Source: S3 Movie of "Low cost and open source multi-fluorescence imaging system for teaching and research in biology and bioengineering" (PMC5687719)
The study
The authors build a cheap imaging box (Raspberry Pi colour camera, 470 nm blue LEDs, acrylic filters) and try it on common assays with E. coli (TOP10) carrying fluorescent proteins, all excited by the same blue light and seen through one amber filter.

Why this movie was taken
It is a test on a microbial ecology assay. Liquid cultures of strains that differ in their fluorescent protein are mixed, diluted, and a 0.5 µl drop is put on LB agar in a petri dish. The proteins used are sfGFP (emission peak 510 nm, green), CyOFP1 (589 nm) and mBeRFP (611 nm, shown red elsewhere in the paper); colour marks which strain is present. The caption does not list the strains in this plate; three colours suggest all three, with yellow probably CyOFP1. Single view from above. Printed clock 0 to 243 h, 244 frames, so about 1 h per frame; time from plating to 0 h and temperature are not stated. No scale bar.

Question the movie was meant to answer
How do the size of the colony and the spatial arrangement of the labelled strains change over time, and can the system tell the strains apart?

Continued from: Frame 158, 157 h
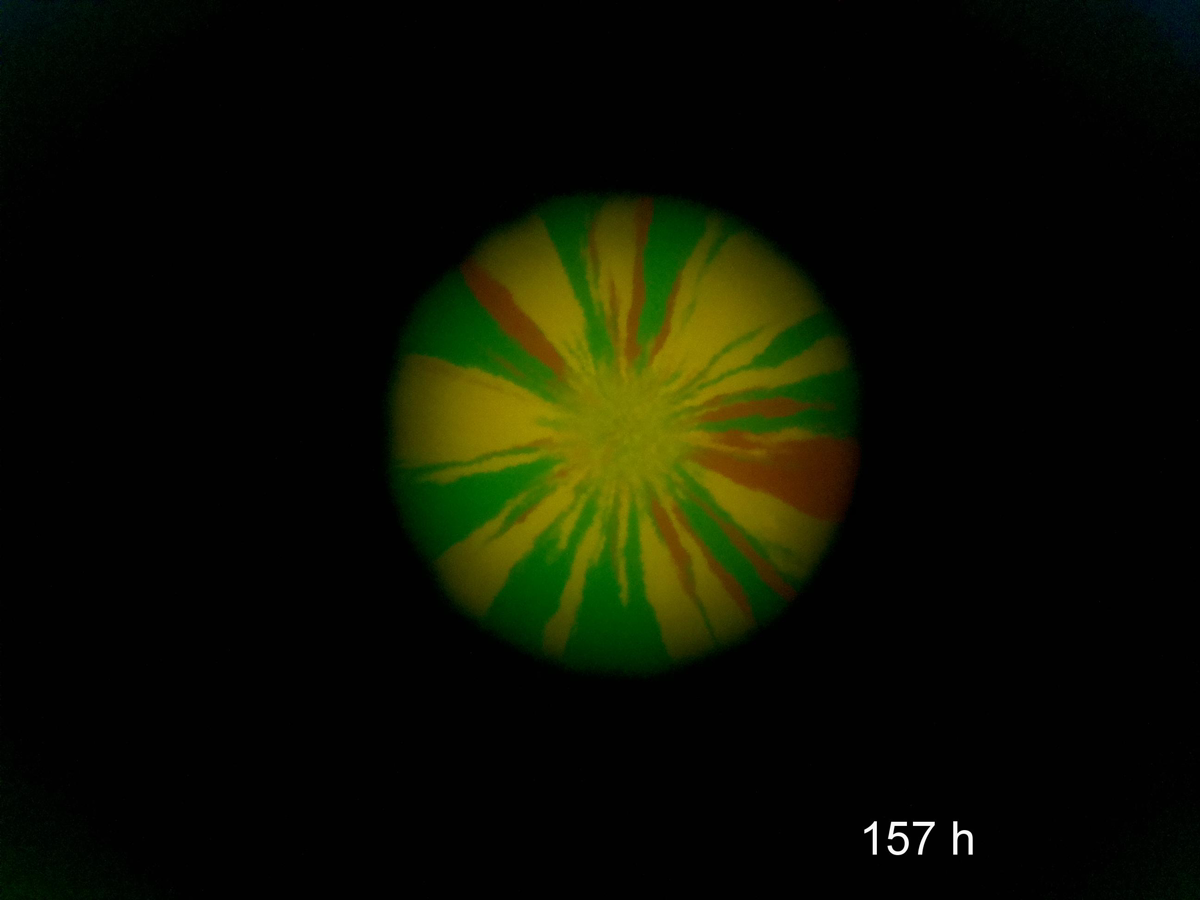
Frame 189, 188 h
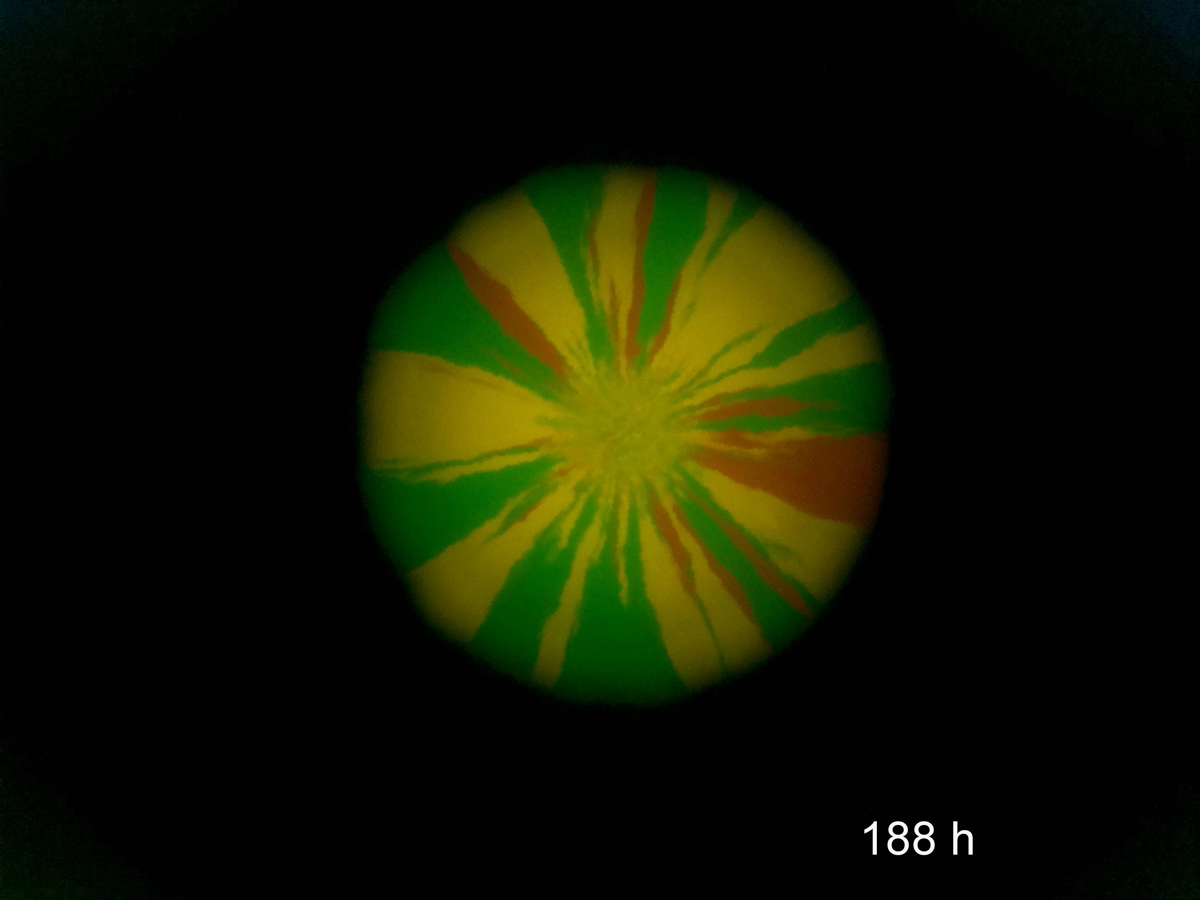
The colony is still growing at its frontier, and the gap between surviving and lost lineages is widening. Its diameter increased about 1.13-fold at a steady pace, with roughly the same edge advance as last interval. This supports a rim of nearly constant width that still gets enough nutrients, even after more than a week.

The mBeRFP sector that tapered between sfGFP neighbours still ends at the same point while the edge has moved on, so it has probably lost the front. Delayed colour is now a weak explanation, because thin mBeRFP sectors elsewhere lengthened with the rim. One of these, between sfGFP and CyOFP1, has narrowed near the edge and may be next. By contrast, a thin sfGFP lineage inside CyOFP1 territory widens toward the rim, so scarcity does not guarantee loss.

The strains are no longer keeping equal pace at the rim. The sfGFP strain's share of ground just behind it rose again, from about 39 to 42%, as several of its broad sectors spread sideways, while mBeRFP fell from about 8 to 6%, mostly by losing thin sectors. That fits a small sfGFP advantage, but one colony cannot rule out chance. The founding area and older borders stayed fixed.

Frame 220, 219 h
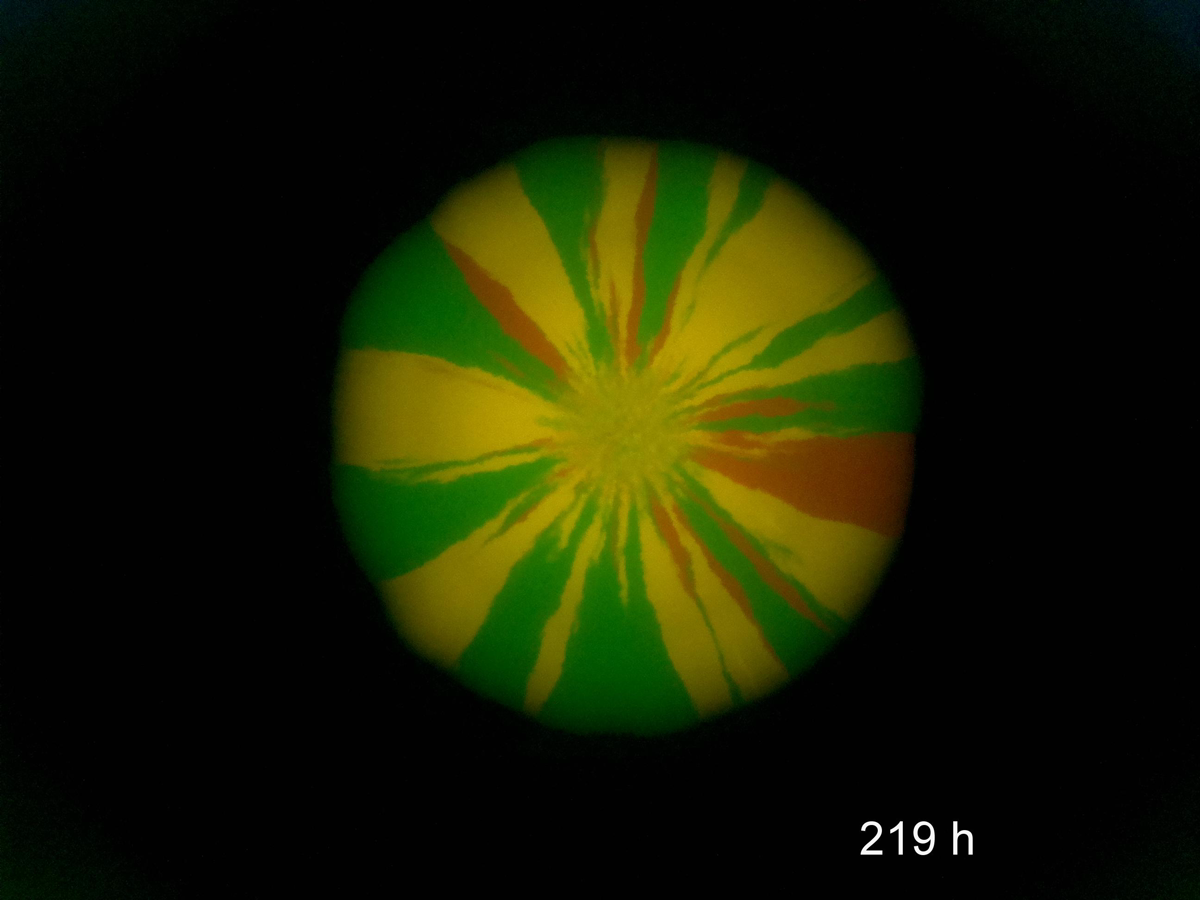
The frontier cells are still feeding and dividing, and narrow lineages keep being pruned. The colony widened about 1.11-fold, with almost the same edge advance as in the last two intervals, so nutrients in the agar still do not visibly limit the rim after nine days.

The mBeRFP sector between sfGFP and CyOFP1 has added only a very thin strip, reaching a shallow dent in the edge. Its few remaining frontier cells may soon be enclosed. Slower growth of mBeRFP cells could have made the dent: the broad mBeRFP sector kept its share of the circumference, but its front now lags a little behind its neighbours, while sfGFP stretches bulge slightly. In other *E. coli* colonies, the fluorescent marker alone changed a strain's expansion speed (PMC5728587), so a small handicap is plausible here. Other thin mBeRFP rays still lengthened with the rim. The mBeRFP and CyOFP1 lineages stranded within sfGFP territory did not resume growth, which supports their loss of the front.

Two thin sfGFP lineages within CyOFP1 territory reach the edge and widened there. Interior borders stayed fixed, so strain shares are still changing only at the rim.

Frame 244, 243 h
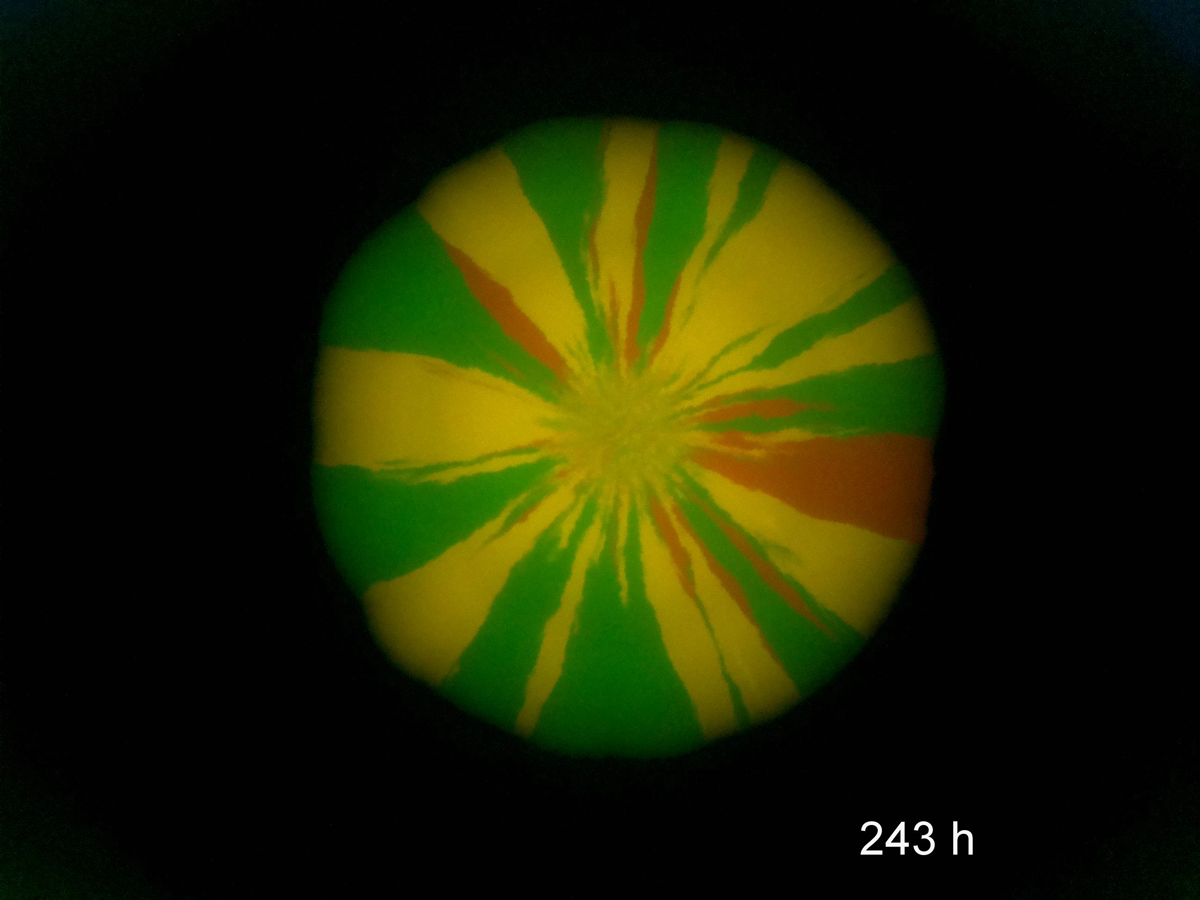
The frontier cells are still dividing at the end of the record, and another mBeRFP lineage has now lost the front. The colony widened about 1.07-fold in this shorter interval, nearly the same hourly advance as before, so the rim is still not visibly starved after ten days.

The narrowing mBeRFP sector was overtaken: its tip stayed put while sfGFP and CyOFP1 cells met beyond it. The dent persists at their junction without deepening, so it may be a trace of the slower lineage that ended there. Two thin mBeRFP rays on the opposite side now also end short of the edge and may be enclosed, although delayed colour could hide survivors. One thin ray between CyOFP1 and sfGFP still advances.

The broad mBeRFP sector kept its share of the circumference, but its front now lags the general outline by about 2% of the colony's radius, and sfGFP stretches bulge slightly beyond it. The loss of thin mBeRFP sectors may therefore reflect a small growth cost as well as chance; one colony cannot separate the two. The founding area and older borders remain fixed, preserving a readable history of three distinguishable strains.

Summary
*E. coli* cells on agar feed, divide and push outward. Colony growth usually depends on a well-fed rim, so cells that lose the edge leave few descendants on new ground. At 0 h the mixed founders formed a dim patch that looked mostly like sfGFP, with a weak longer-wavelength glow inside. Over about 18 to 33 h the colony spread and mBeRFP sectors appeared. By 64 h, broad sectors, probably CyOFP1, lay beside sfGFP and mBeRFP territories.

From 95 to 243 h these sectors lengthened while chance and crowding cut off narrow ones. One thin CyOFP1 ray was stranded by 126 h, and most thin mBeRFP sectors lost the edge later. Cells behind the front kept their places, so the founding mixture survives as a mottled centre about as wide as the original patch, and each sector records its lineage's history outward. The front was still advancing at 243 h.

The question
Mostly clear. The colony widened about 5.2-fold from 0 to 243 h, though not at one speed. The edge moved fastest at about 30 to 50 h, slowed to about a third of that by 120 to 130 h, then recovered within about twelve hours to roughly two-thirds of its peak and held nearly steady to the end. The blurred early rim and missing scale bar limit precision. The arrangement changed from an unresolved mixture (0 h) to fine rays (33 h), many sectors (95 h), then fewer, broader ones (188, 243 h). Just behind the rim, sfGFP rose from about 30% (95 h) to 44% (end), CyOFP1 fell from about 60 to 51%, and mBeRFP from about 10 to 6%. The system separates three colours clearly from about 64 h, but not in young or finely mixed regions. The caption lists no strains, but the authors' single-strain plates show matching hues, so the names are well supported.

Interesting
The front slowed and then recovered on every side, while the plate also shifted slightly in view. A passing change in temperature or humidity is my best guess, since starvation should not reverse. Logging both beside a replicate colony would test this.

The mBeRFP strain held roughly eight places at the rim at 95 h but only one broad sector and perhaps a thread or two at 243 h. Its broad front came to lag by about 2% of the radius, while sfGFP bulged and spread sideways. Small differences in expansion speed are plausible, as marker choice changed speed in other *E. coli* colonies (PMC5728587), but one colony leaves chance possible. Shallow dents also persist at borders, one beyond a lost mBeRFP lineage. Replicate colonies, swapped proteins and pairwise competitions would help.

Young CyOFP1 ground looks like sfGFP before turning yellow. The change follows distance behind the edge more than hours: where the front crawled, the same ground took about three times as long to turn. A fixed maturation time therefore fits poorly. A thin, dim rim, or slower maturation under the same conditions that slowed growth, fits better. Imaging rim thickness and colour together would separate these.

